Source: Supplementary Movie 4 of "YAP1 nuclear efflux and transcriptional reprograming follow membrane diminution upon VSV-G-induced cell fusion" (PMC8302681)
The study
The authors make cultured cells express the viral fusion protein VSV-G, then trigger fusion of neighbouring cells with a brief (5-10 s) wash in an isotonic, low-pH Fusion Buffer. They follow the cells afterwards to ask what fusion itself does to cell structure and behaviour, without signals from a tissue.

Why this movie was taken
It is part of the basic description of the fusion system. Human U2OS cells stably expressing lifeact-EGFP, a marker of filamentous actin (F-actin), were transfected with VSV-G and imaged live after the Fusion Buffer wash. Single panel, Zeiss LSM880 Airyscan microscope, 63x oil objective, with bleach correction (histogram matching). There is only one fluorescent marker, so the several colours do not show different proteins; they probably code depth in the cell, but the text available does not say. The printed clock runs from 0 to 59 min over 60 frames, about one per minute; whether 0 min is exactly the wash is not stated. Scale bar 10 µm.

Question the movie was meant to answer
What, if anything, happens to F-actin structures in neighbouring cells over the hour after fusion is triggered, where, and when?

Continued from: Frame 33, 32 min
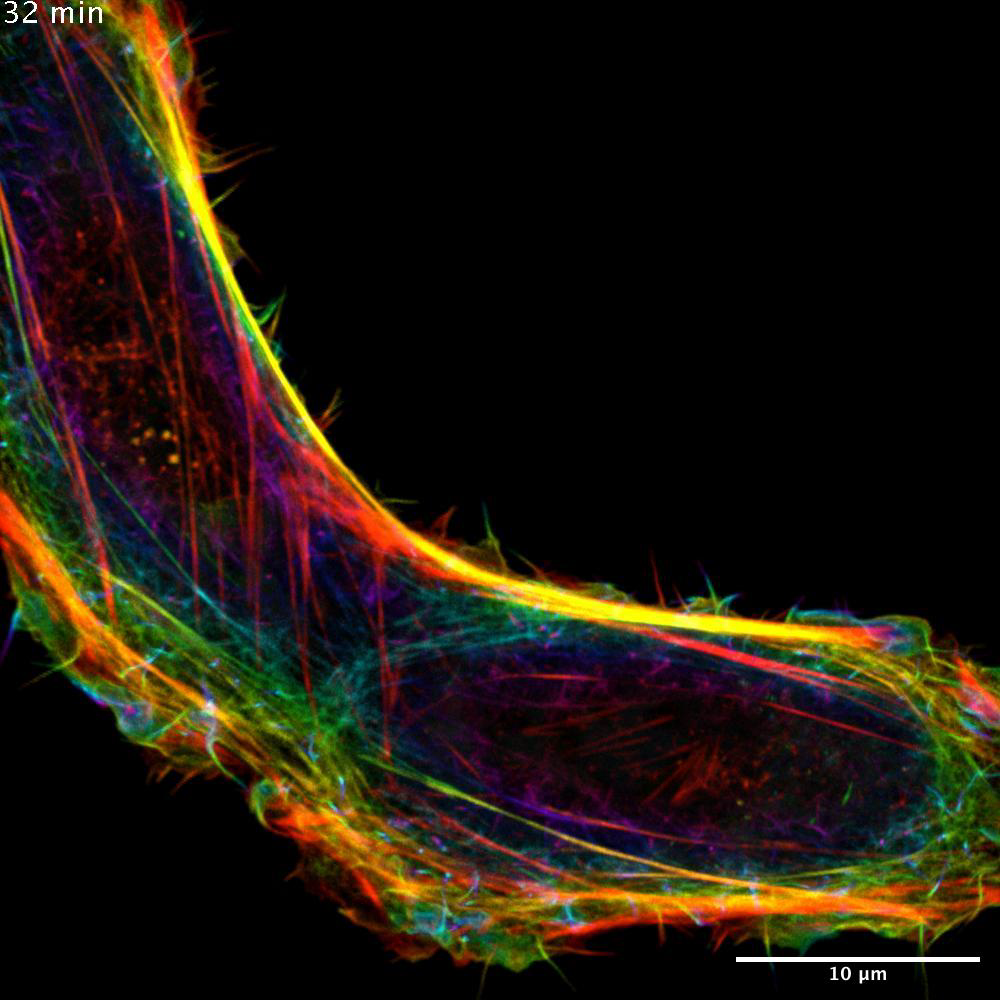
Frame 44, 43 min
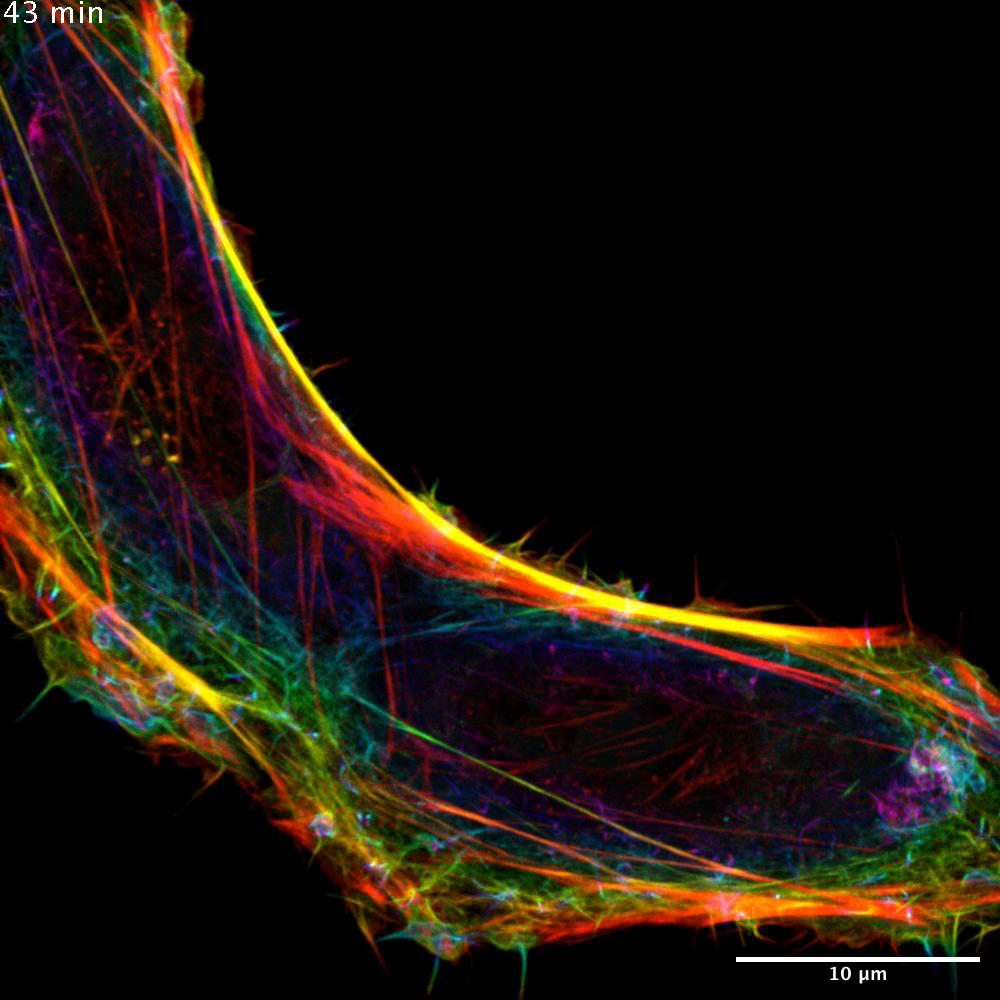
The former cells are increasingly sharing load along the inner edge. The corner cable has moved outward by about 1 µm more and curves more smoothly, as expected if tension straightens a continuous edge. The wedge behind it now continues as a thick band into the lower half. Since about 36 min its inner border has hardly moved while the cable advances, so the wedge is widening rather than simply being drawn into the cable, and some of its fibres are probably held by adhesions.

The outer side is integrating differently. The upper half's edge bundle tapers into loose strands and mesh at the junction, while stronger bundles gather just inside the lower half's margin. A long fibre beside the lower nucleus now reaches farther into the old contact mesh, so some anchorage may be shared. Fewer upright fibres cross the junction, but several remain.

The signal-poor area that probably marks the upper nucleus has shifted about 1 µm sideways, toward the inner edge, while the puncta within its outline stay put. The cell body may therefore be moving over anchored ventral actin, but the nuclei have not clearly approached.

A convoluted actin patch a few micrometres wide has formed beyond the lower nucleus, probably a dorsal ruffle or macropinocytic cup. Lying far from the contact, it need not reflect fusion. A smaller one near the contact formed and dispersed within minutes.

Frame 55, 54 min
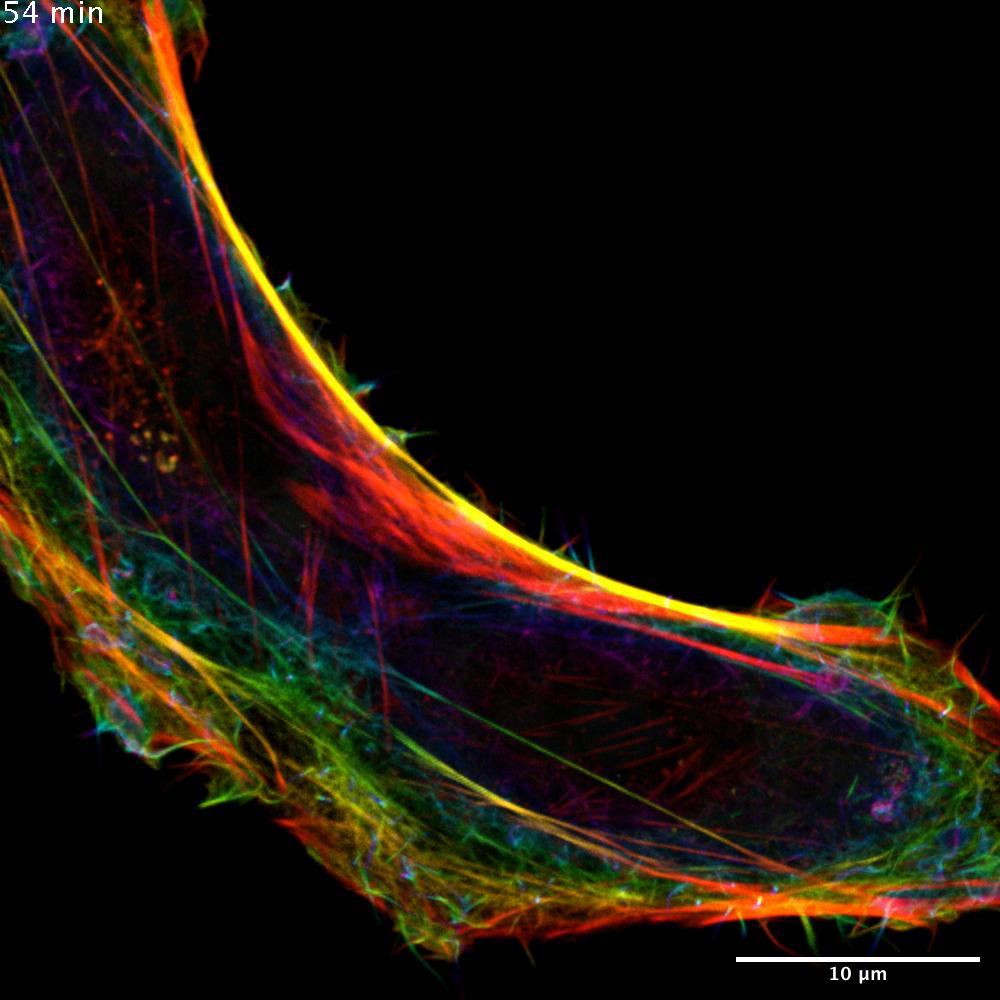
The shared inner edge is still pulling itself straighter, and integration has now reached the outer side. The corner cable has moved outward by another 1 µm or so, while the wedge behind it has widened further, with a clearer gap between them. The wedge's blunt inner tip has stayed in place, as if still anchored.

On the outer side, loose mesh has given way to finer fibres running along the edge through the junction. From about 48–51 min a thin fibre from the upper half appears to link with the long one beside the lower nucleus. If depth is coded, it runs above the ventral stress fibres, through the cell body. It bends by about 17° where a short side branch joins it, as a loaded fibre would if the branch pulled sideways. That suggests load now crosses the old boundary there too, although the upper edge bundle still splits into loose strands.

The side of the upper nucleus's signal-poor area nearest the inner edge has moved about another 1 µm that way, over puncta that stay put. This is the direction in which the corner is filling, not along the cells toward the other nucleus.

The actin patch beyond the lower nucleus has shrunk to a small remnant, fitting a transient ruffle or cup. A few upright fibres persist, so actin is integrating without obvious nuclear clustering.

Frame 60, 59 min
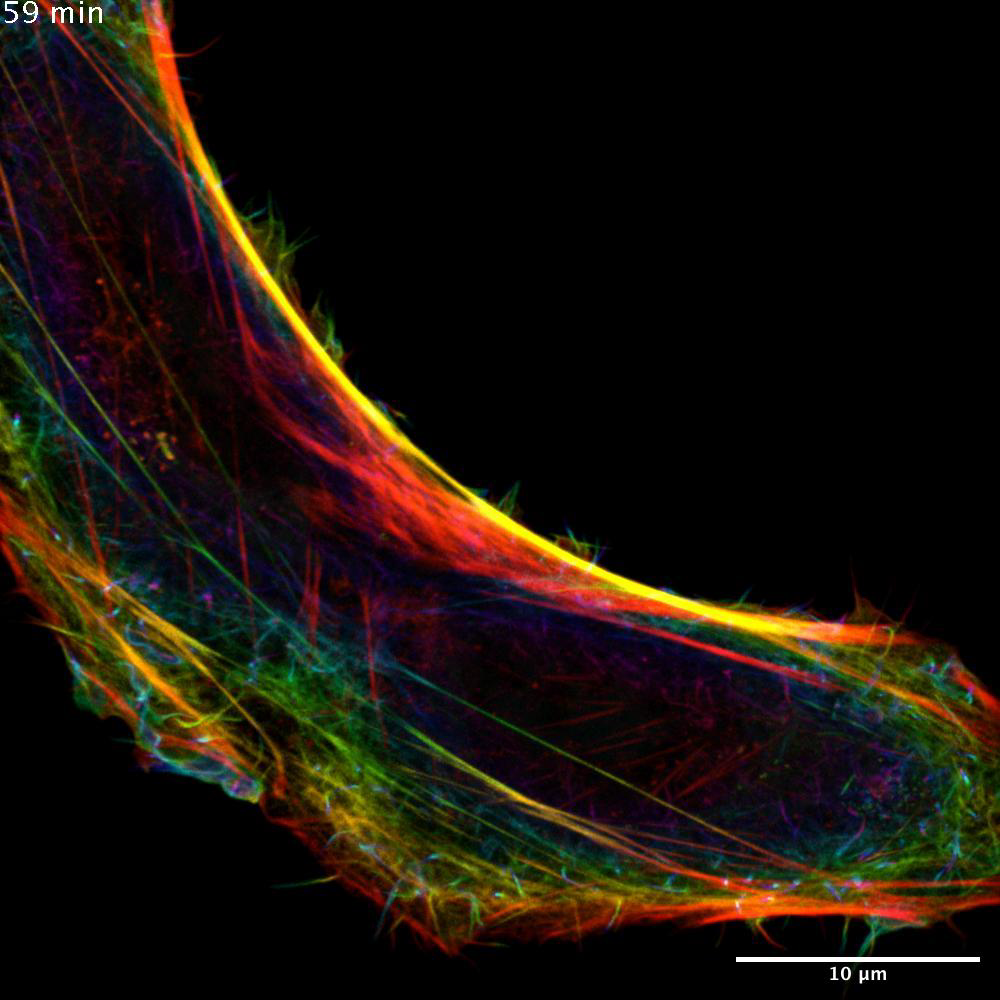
The linked halves keep tightening into one contractile system. On the outer side of the junction, the fibre from the upper half still runs toward the long fibre beside the lower nucleus, so the link has lasted for at least eight minutes. It has not pulled straight: a bend of about 15° persists, and the bend point, with its side branch, has slid about 1.5 µm toward the old contact. A lasting bend suggests that the branch still pulls sideways, while its sliding suggests that the two bundles are separating or that the branch's attachment is moving. The fibre may bear load, but its shape alone does not show rising tension.

The inner cable has advanced only a few tenths of a micrometre. The wedge's blunt tip and the upright fibres persist, as if still anchored, while short-lived spiky sheets form beyond the cable. The patch beyond the lower nucleus has dispersed into puncta.

After an hour, integration remains partial: the outer margin still ruffles around a small indentation, and the nuclei have not clearly approached along the cells. Overall, local boundary actin was remodelled first, and shared bundles formed over tens of minutes. Fusion is the likeliest explanation, but lifeact alone cannot prove cytoplasmic mixing.

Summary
Two U2OS cells begin with separate contractile actin frameworks, and the hour ends with those frameworks partly joined. For the first few minutes, fine cortical actin turns over within a minute while stress fibres hold their courses and mostly stop near the contact. Around 4 min the contact actin gathers into coarse strands around rounded gaps. Between about 5 and 9 min these break up and, if the signal is depth-coded, the contact's upper surface rises toward cell-body height, leaving a smooth cable around the inner corner. That edge stays nearly still until about 15 min, then advances by nearly 5 µm at about 0.1 µm/min (roughly 6 µm along the oblique line of the kymograph). Ventral puncta barely move, so this is not drift. A tense cable with anchored ends would move this way: shortening pulls a concave edge outward, as contracting cables do at concave epithelial edges (PMC10482382), while cytoplasm and membrane fill in behind it. Upper-cell fibres splay by 23 min and merge beside the cable as a wedge by 32 min. On the outer side, a long fibre appears to link the halves from about 48–51 min and keeps a bend to the end. Myosin probably drives the tightening, but it is not labelled.

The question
Boundary F-actin is dismantled first, mostly at 5–9 min, and shared bundles then form over tens of minutes, first along the inner edge (23–43 min) and later across the outer side (48–59 min). Integration is incomplete: a few upright fibres persist at the old contact, and the outer margin is still loose and indented. The movie answers where and when actin changes fairly clearly, best at 4–10, 14, 43 and 59 min and in the kymograph. It only partly answers whether fusion caused the change. Both cells carry lifeact, no membrane or cytoplasmic-mixing marker shows pore opening, and no acid-washed cells without VSV-G are shown. In other fusions from this study, dye enters neighbours within minutes and the cleft between a fused pair fills over about 10 min, so the timing here fits fusion without proving it. The upper cell's far end also rises, more gradually, so not all of the early change is local. Histogram matching makes actin amounts unreliable.

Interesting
1. The contact clears and rises at 5–9 min, but the inner edge waits until about 15 min before advancing fairly steadily. Boundary clearance may have to come before the cable can bear load across both cells. I am confident of the lag but unsure of its cause. A cytoplasmic dye in one cell would time fusion, and laser-cutting the cable or inhibiting myosin would test tension.

2. From about 36 min the wedge's inner border barely moves while the cable advances, so the wedge widens. Adhesions may hold older fibres as new ones assemble, or the cable may leave fibres behind. The geometry is clear and the mechanism is a guess. Paxillin imaging and photobleaching or photoactivating actin in the cable would separate these.

3. A cluster of puncta within the contact end of the upper nucleus's outline, probably near the ventral surface, stays in place for the hour despite rapid turnover around it. From about 30 min the signal-poor area that probably marks the nucleus shifts about 2 µm sideways toward the filling corner, as if the body moves over anchored actin. The puncta could be ventral adhesive structures or actin on vesicles; some merge into curved clumps after about 50 min. I am fairly sure the cluster persists, less so that the nucleus moves. Nuclear dye with adhesion, clathrin and endosome markers would settle both.

